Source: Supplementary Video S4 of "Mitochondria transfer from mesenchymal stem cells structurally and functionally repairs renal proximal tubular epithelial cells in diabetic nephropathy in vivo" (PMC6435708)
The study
The authors work on diabetic nephropathy. They make rats diabetic with streptozotocin (STZ), culture proximal tubular epithelial cells (PTECs) from their kidneys, and expose these cells either to rat bone marrow-derived mesenchymal stem cells (MSCs) or to mitochondria isolated from those MSCs.

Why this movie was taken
It belongs to the isolated-mitochondria experiments, meant to separate the action of mitochondria from other actions of whole MSCs. MSCs were given a lentivirus so that their mitochondria carry the red fluorescent protein DsRed2; the mitochondria were then isolated by breaking the cells and centrifuging, and added to primary PTECs from STZ rats. No whole MSCs were added. Grey is phase contrast; red is DsRed2, marking the added mitochondria. The PTECs carry no fluorescent label. Single panel, widefield time-lapse at 37 °C, 5% CO2. Filming began 12 h after the mitochondria were added; the printed clock (h:min:s) counts from the start of filming and runs from 0 to about 23 h 56 min. The frame interval is not stated. Scale bar 50 µm.

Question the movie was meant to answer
Where is the red signal relative to the PTECs, and what happens to it and to the cells over about a day?

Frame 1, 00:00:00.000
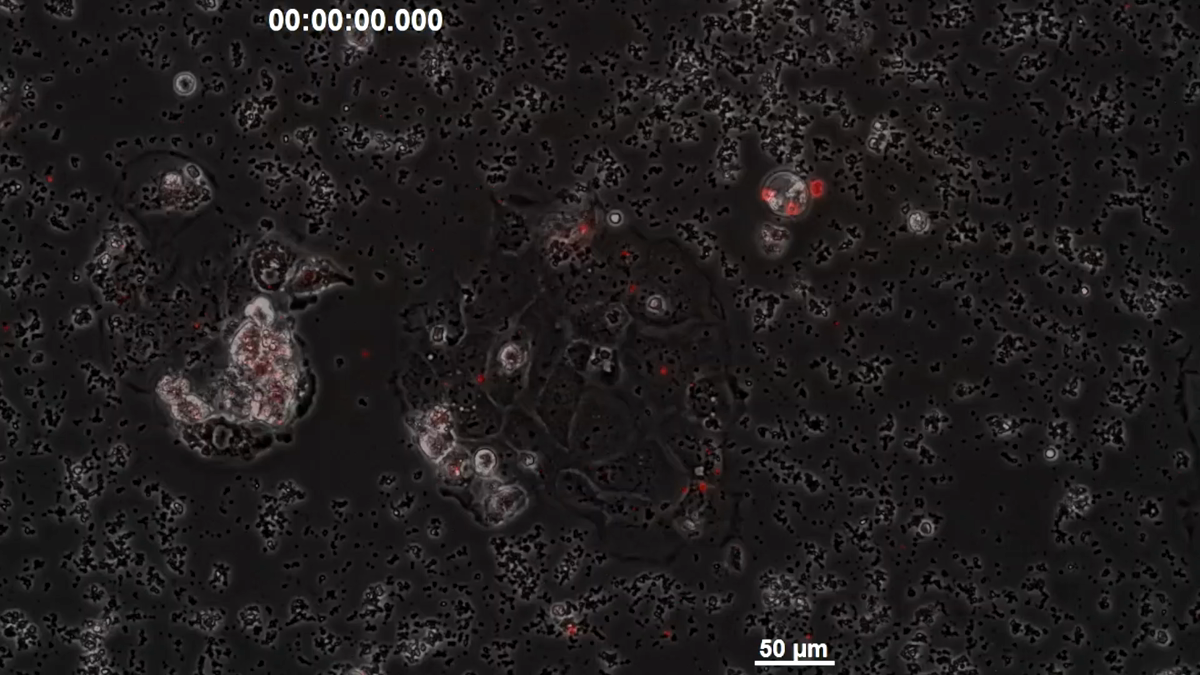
The proximal tubule cells here come from diabetic rats. In the kidney, this epithelium reclaims filtered solutes and proteins, using abundant mitochondria to power transport and a very active endocytic pathway for protein uptake. Diabetes is known to strain both. The experiment asks whether such cells take up mitochondria from MSCs without the MSCs themselves, and what becomes of that cargo.

Twelve hours after addition, the PTECs form a flat, spread central island with thin margins and a neighbouring group that is partly piled up and rounded, so some cells are attached and others are probably stressed or dying. Particles a few micrometres across litter the dish, probably clumped mitochondrial preparation and cell debris; most lack detectable DsRed2. The ground beside the neighbouring group is unusually clean while several of its cells are packed with dark granules, suggesting that they have gathered or engulfed particles.

DsRed2 appears as sparse puncta over the central island and as brighter patches on a round body outside it, perhaps a dead cell or a carried-over MSC remnant. The diffuse signal in the piled cells could be internalised DsRed2 or autofluorescence. Widefield imaging cannot separate puncta inside cells from those on their surface, and DsRed2 does not report mitochondrial function.

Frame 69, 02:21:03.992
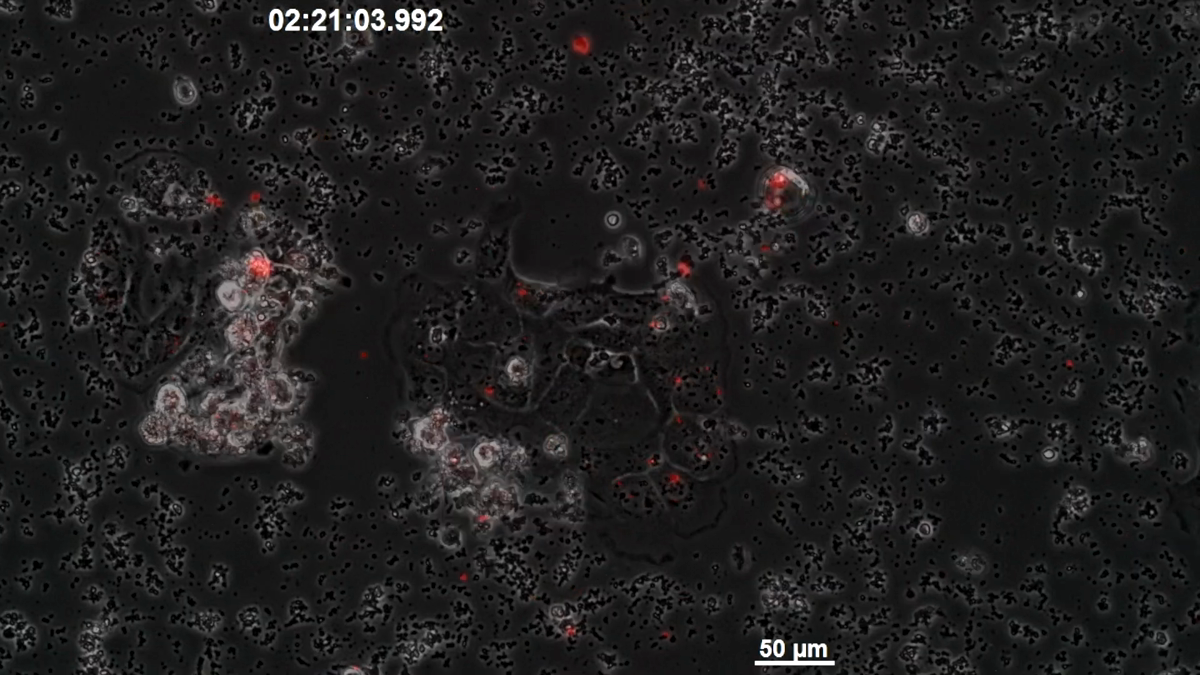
The PTECs are losing attachment and some are probably dying, while DsRed2 material is still reaching them more than 13 hours after it was added. In the piled group, the granule-laden cells along the margin pull in and break up into rounded, bleb-like bodies, a pattern that fits apoptosis, though no death marker is present. The piled edge of the central island becomes similarly granular. At its top, the island withdraws and leaves bare ground beneath a smooth concave edge, as expected of an actomyosin-tensed margin strung between remaining adhesions.

A DsRed2 clump roughly 15 µm across appears on the piled group between 1:10 and 1:30 and stays there. It is far larger than one mitochondrion, so it is probably a drifting aggregate that stuck; this shows binding, not uptake. Puncta over the island's flat cells shift and become more numerous, whereas one on bare ground stays fixed. The shifting puncta therefore seem to be carried by the cells, inside or on the surface.

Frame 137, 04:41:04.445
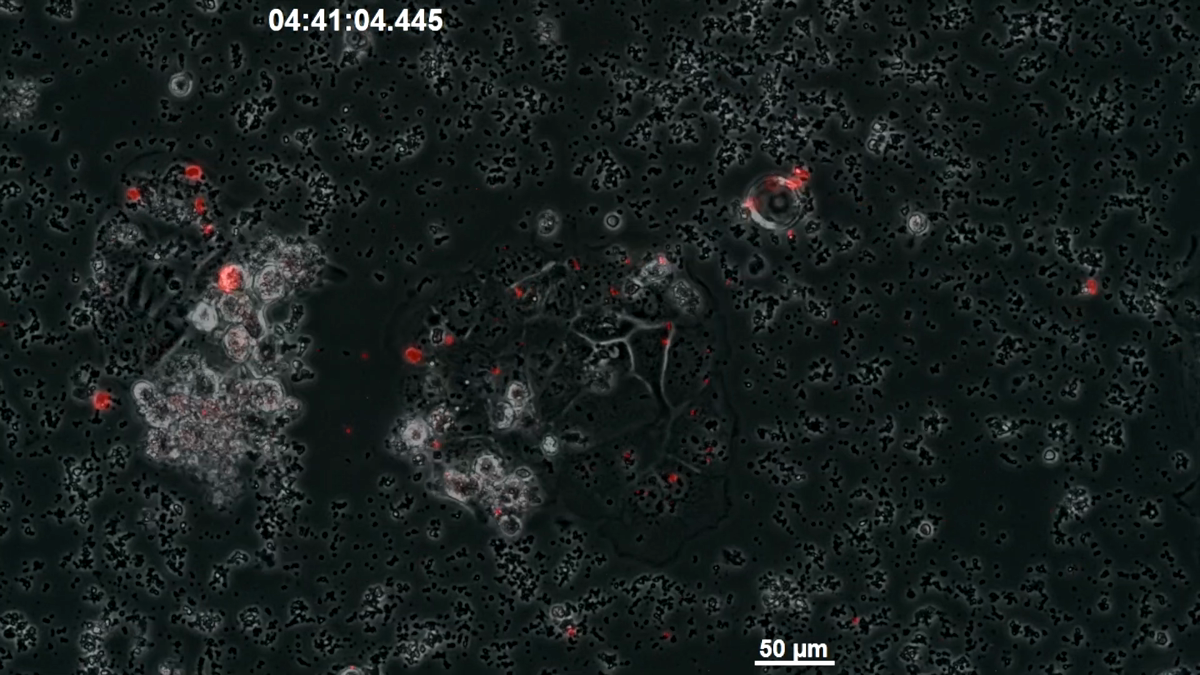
The island's surviving PTECs are re-spreading while the piled cells keep deteriorating. The bare concave gap at the island's top is refilled by a thin, rounded margin, evident by about 3:30, so the earlier withdrawal was temporary. Such sheets are usually driven by actin-based protrusion and new adhesions. By contrast, the piled group divides into rounded upper cells and a loosening granular mass, consistent with continued detachment and death.

DsRed2 clumps bind unequally. The thinly spread cell at the group's upper end already carries one clump and gains others by about 3:20 and 4:05, all of which stay. One reaches the island margin facing the piled group by 2:46 and stays too; others touch the island's top and its piled edge but leave between views. The large clump on the piled group shifts along with it, supporting firm attachment without proving uptake. Puncta persist over the flat cells, with no obvious spread into a mitochondrial network.

The isolated round body changes outline while its DsRed2 shifts to one edge. That weakens the idea of an inert remnant; it could be a living carried-over cell or a blebbing, dying one.

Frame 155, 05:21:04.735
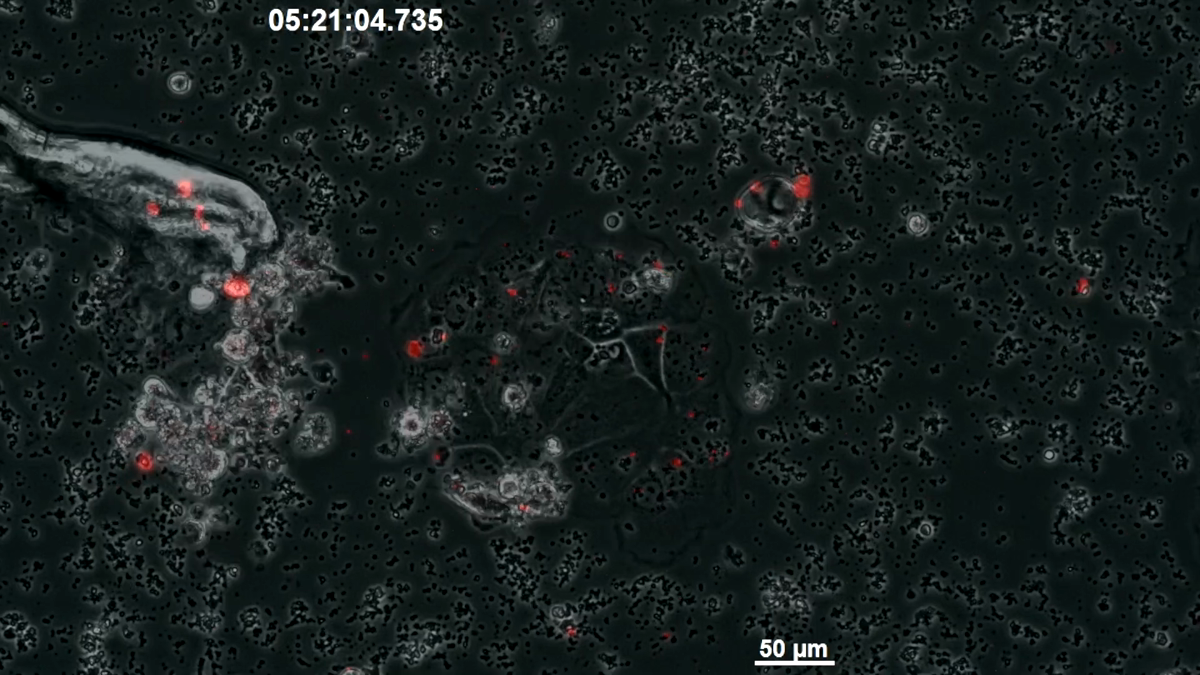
The PTECs of the neighbouring group are being pulled out of shape and apart, and DsRed2 material bound to them moves with them. On the thinly spread cell at the group's upper end, two DsRed2 spots close from roughly 40 to 25 µm apart, fastest after 5:06, probably because the cell contracts beneath them or transports them inward. That strengthens cell association but leaves inside or surface unresolved.

Below, the granular mass loosens into lobes while a DsRed2 clump at its outer edge, joined by granular material from about 4:51, is drawn alongside it by 5:16. Tethering and pulling fit better than free drift. The island's piled edge compacts into an elongated mass, while its flat cells keep their margin and discrete puncta.

The isolated round body loses its bright rim, so it may be flattening or losing integrity. The large sheet over the upper cell appears within five minutes and is probably drifting debris or a fibre, not cell growth; the DsRed2 spots showing through it were already there.

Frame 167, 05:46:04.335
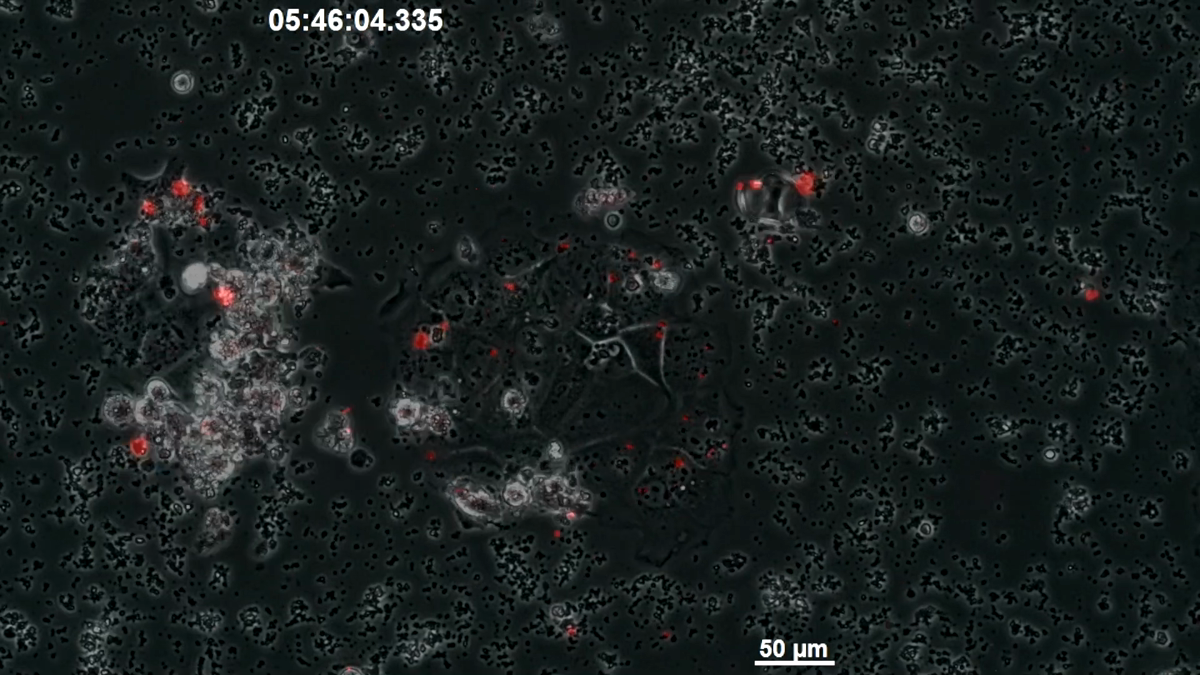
The piled PTECs are drawing back together rather than continuing to separate, so the earlier "pulled apart" reading needs softening: the lower granular mass tightens and rejoins the upper part. Residual contractility and cell-cell adhesion could do this even among dying cells.

The overlying sheet has gone by 5:26 and the spread cell beneath is intact, confirming passing debris. The cell's DsRed2 spots stay in place, so they are firmly held, and their convergence has stopped at about 25 µm.

Loose material in the gap to the island is stirred up over the same minutes, probably by the passing sheet. A granular body there moves roughly 15 µm toward the island, changing outline between views as several free bodies around it do. Of two DsRed2 puncta that had lain fixed on the bare ground since the start, one is dislodged after 5:21 and travels about 35 µm until it lies against this body at 5:46; the other does not move. Both body and punctum are displaced, so drift fits better than a cell crawling out to gather material, and engulfment is not shown.

The isolated round body loses its ring for bar-like folds, mostly after 5:41, while keeping its DsRed2; collapse or vigorous contraction would fit. The island's flat cells retain discrete puncta.

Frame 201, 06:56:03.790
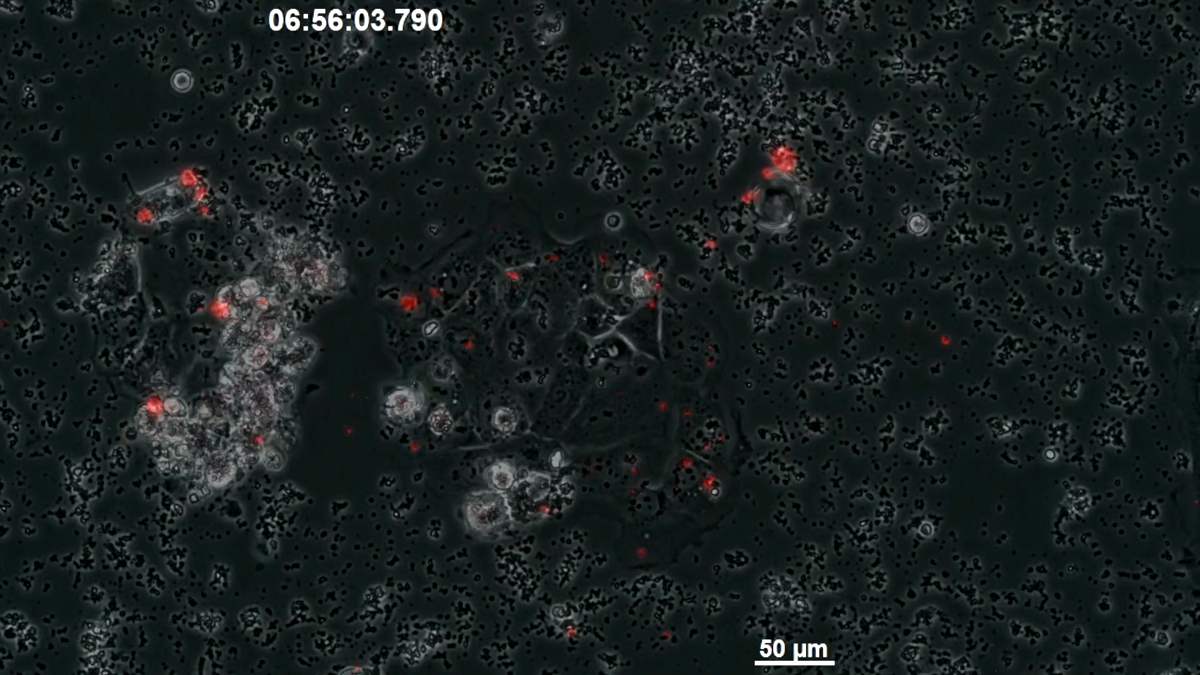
The piled PTECs keep condensing while DsRed2 material drifts across the gap and lodges against them. The granular body that had approached the island leaves the DsRed2 punctum it had overlain, so contact did not mean capture, and apparently slides about 40 µm along the group's edge in under ten minutes, more like a loose body than a crawling cell. That punctum stays on bare ground. A larger clump jumps roughly 20 and then 40 µm between successive views over bare ground, too fast for an epithelial margin, and stops beside the group by 6:16. It is then drawn about 25 µm into the group's outline by 6:56, at around 0.6 µm per minute. Arrival by flow followed by transport with the cell margin fits best; engulfment remains unproven. Another clump lands on the island's far margin by about 6:10 and stays.

The spread upper cell contracts into a narrow, sharp-edged body, mainly after 6:41, and its DsRed2 spots stay attached. The island's piled edge rounds into separate spheres over the same period, consistent with detachment, while its flat sheet persists with discrete puncta.

The isolated body regains a round outline, so its earlier folding was reversible rather than terminal collapse. Its DsRed2 now projects outward as a cluster, suggesting material on the surface or in a bleb.

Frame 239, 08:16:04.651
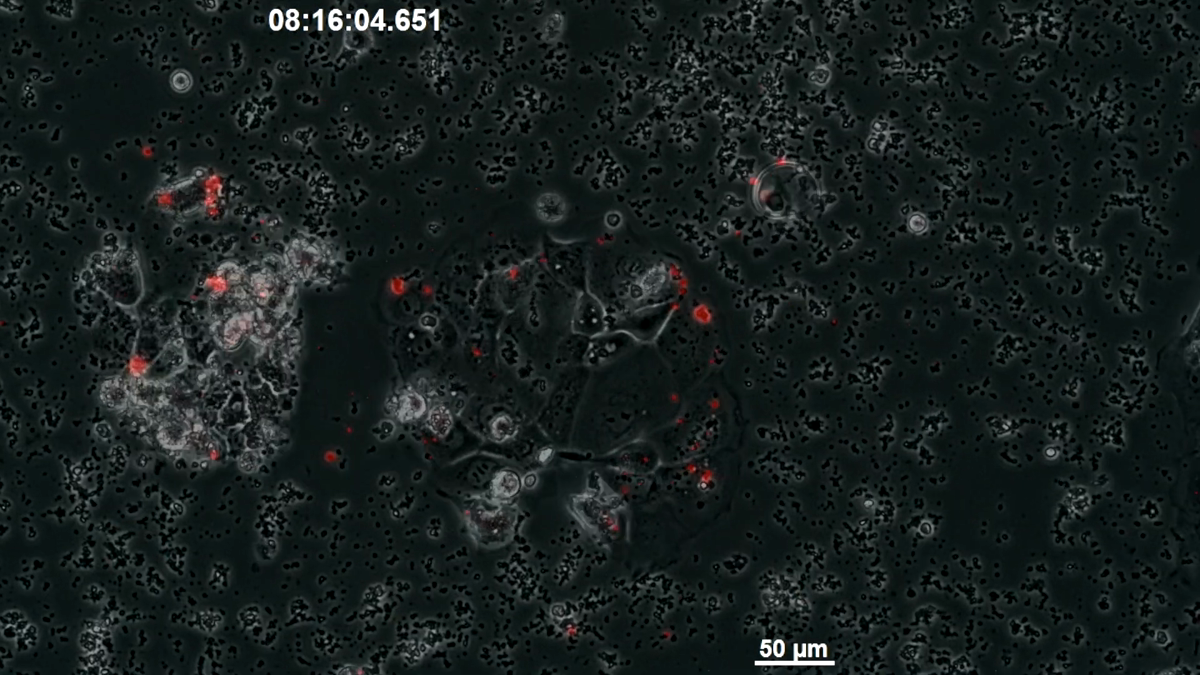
Some piled PTECs are re-spreading, so the earlier reading of steady death was too broad for this group. In the group's lower part, tight granular bodies open from about 7:36 into flatter, granule-filled areas with sharp borders, while rounded cells persist around them. An upper lobe stretches roughly 20 µm toward the island by 7:21, then draws back by 8:16 without taking the DsRed2 clump there. The island's detaching spheres also loosen into ruffled, broader bodies after 7:46, one carrying puncta. Renewed actin protrusion and adhesion are the likely cause.

DsRed2 attachment remains reversible. The isolated body loses its projecting cluster by 7:06, favouring loose surface material or a shed bleb; meanwhile a clump appears on the island's outer margin and stays. A transfer is possible but not seen. The group's lower clump shifts outward with its margin. A granular body drifting past at 7:21 has diffuse signal like the piled cells, so that signal alone is weak evidence of mitochondrial uptake.

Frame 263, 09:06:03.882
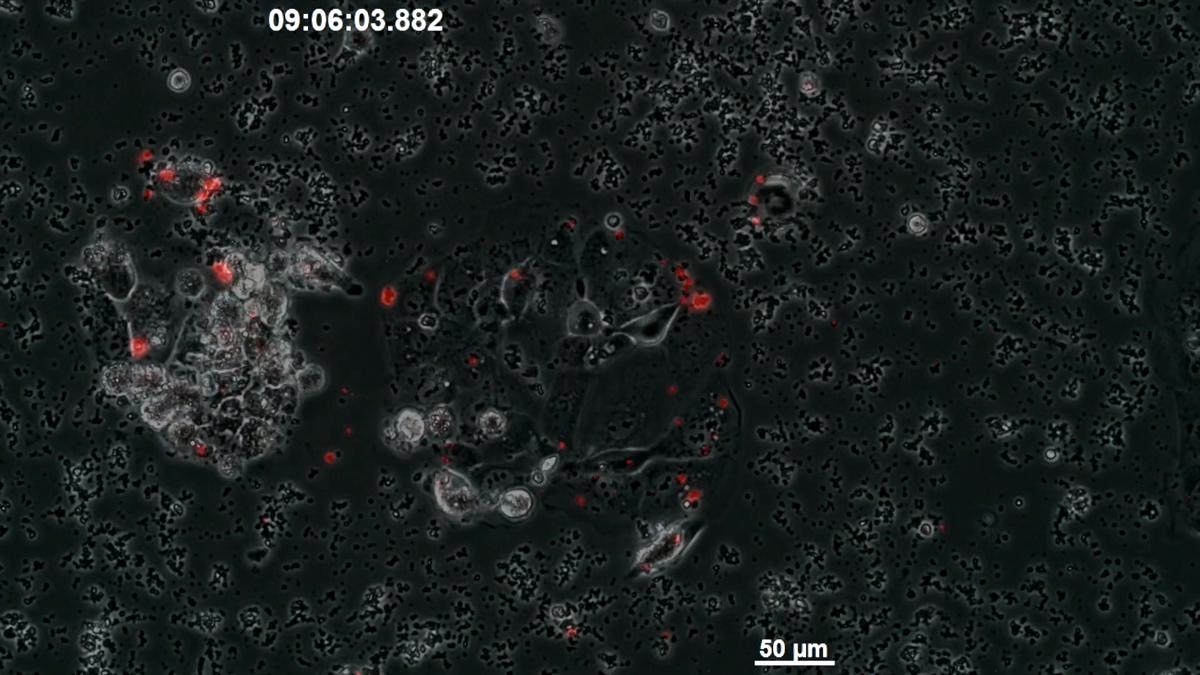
A motile cell breaks away from the island's lower margin, which corrects the earlier view that this body was simply detaching. Its ruffled front turns outward and it moves about 45 µm in 50 minutes, mostly after 8:31, ending elongated. It takes several DsRed2 puncta with it, while one beside it stays behind. Cargo that travels with a crawling cell is firmly bound or internalised. That speed is brisk for epithelium, so a contaminating phagocyte is possible.

At the island's top, a cell's taut, concave-edged processes flatten after 8:41 and a thin margin advances, carrying a punctum roughly 20 µm outward, as in the earlier re-spreading. A granular body over this region shifts away by 8:41 without the adjacent DsRed2 cluster, so that cluster belongs to the margin.

The piled group's cells diverge. Those on its outer side stay rounded and heaped, and rounded bodies crowd its middle by 9:06, yet the flattened patch facing the gap keeps its bright, cobbled borders, so spreading there has held. Its upper lobe stretches toward the island's DsRed2 clump but does not visibly capture it.

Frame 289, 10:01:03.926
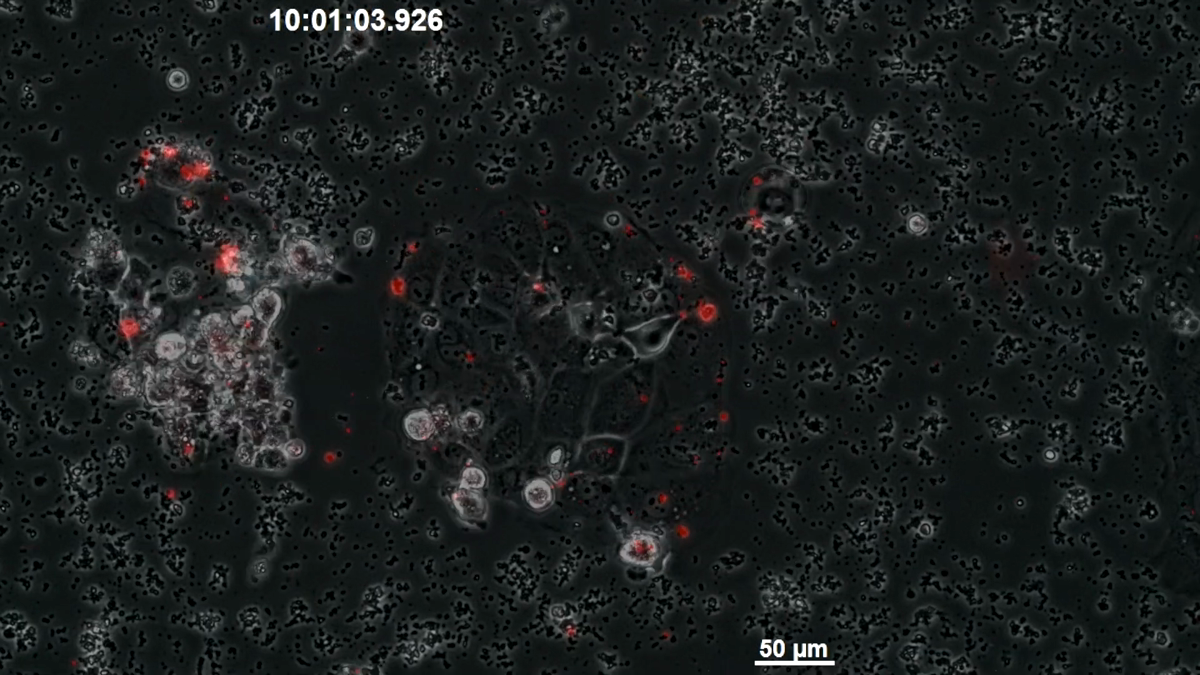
The motile cell that left the island has stopped and rounded up, and its DsRed2 stays with it. From 9:06 to 9:26 it broadens and shifts slightly, then contracts into a compact body by 10:01, with the signal now in mid-outline. That favours internalised cargo, although a surface patch seen from above would look the same. A DsRed2 cluster behind it travels about 25 µm the same way, perhaps tethered or carried by the island's margin.

On the island's opposite flank, a punctum glides steadily about 20 µm outward while the nearby clump shifts slightly inward. Such independent movements suggest local cortical or membrane transport rather than drift of the whole sheet.

The ruffled cell at the island's lower edge rounds up, briefly has a DsRed2 clump beside it at 9:51, and then appears as two unequal bodies, probably blebbing or overlap rather than division.

The piled group stays granular, its neck to the upper clump thinning after 9:41. A rounded body slides roughly 40 µm along its margin between 9:11 and 9:26, so quickly that rolling or loose attachment is as plausible as crawling.

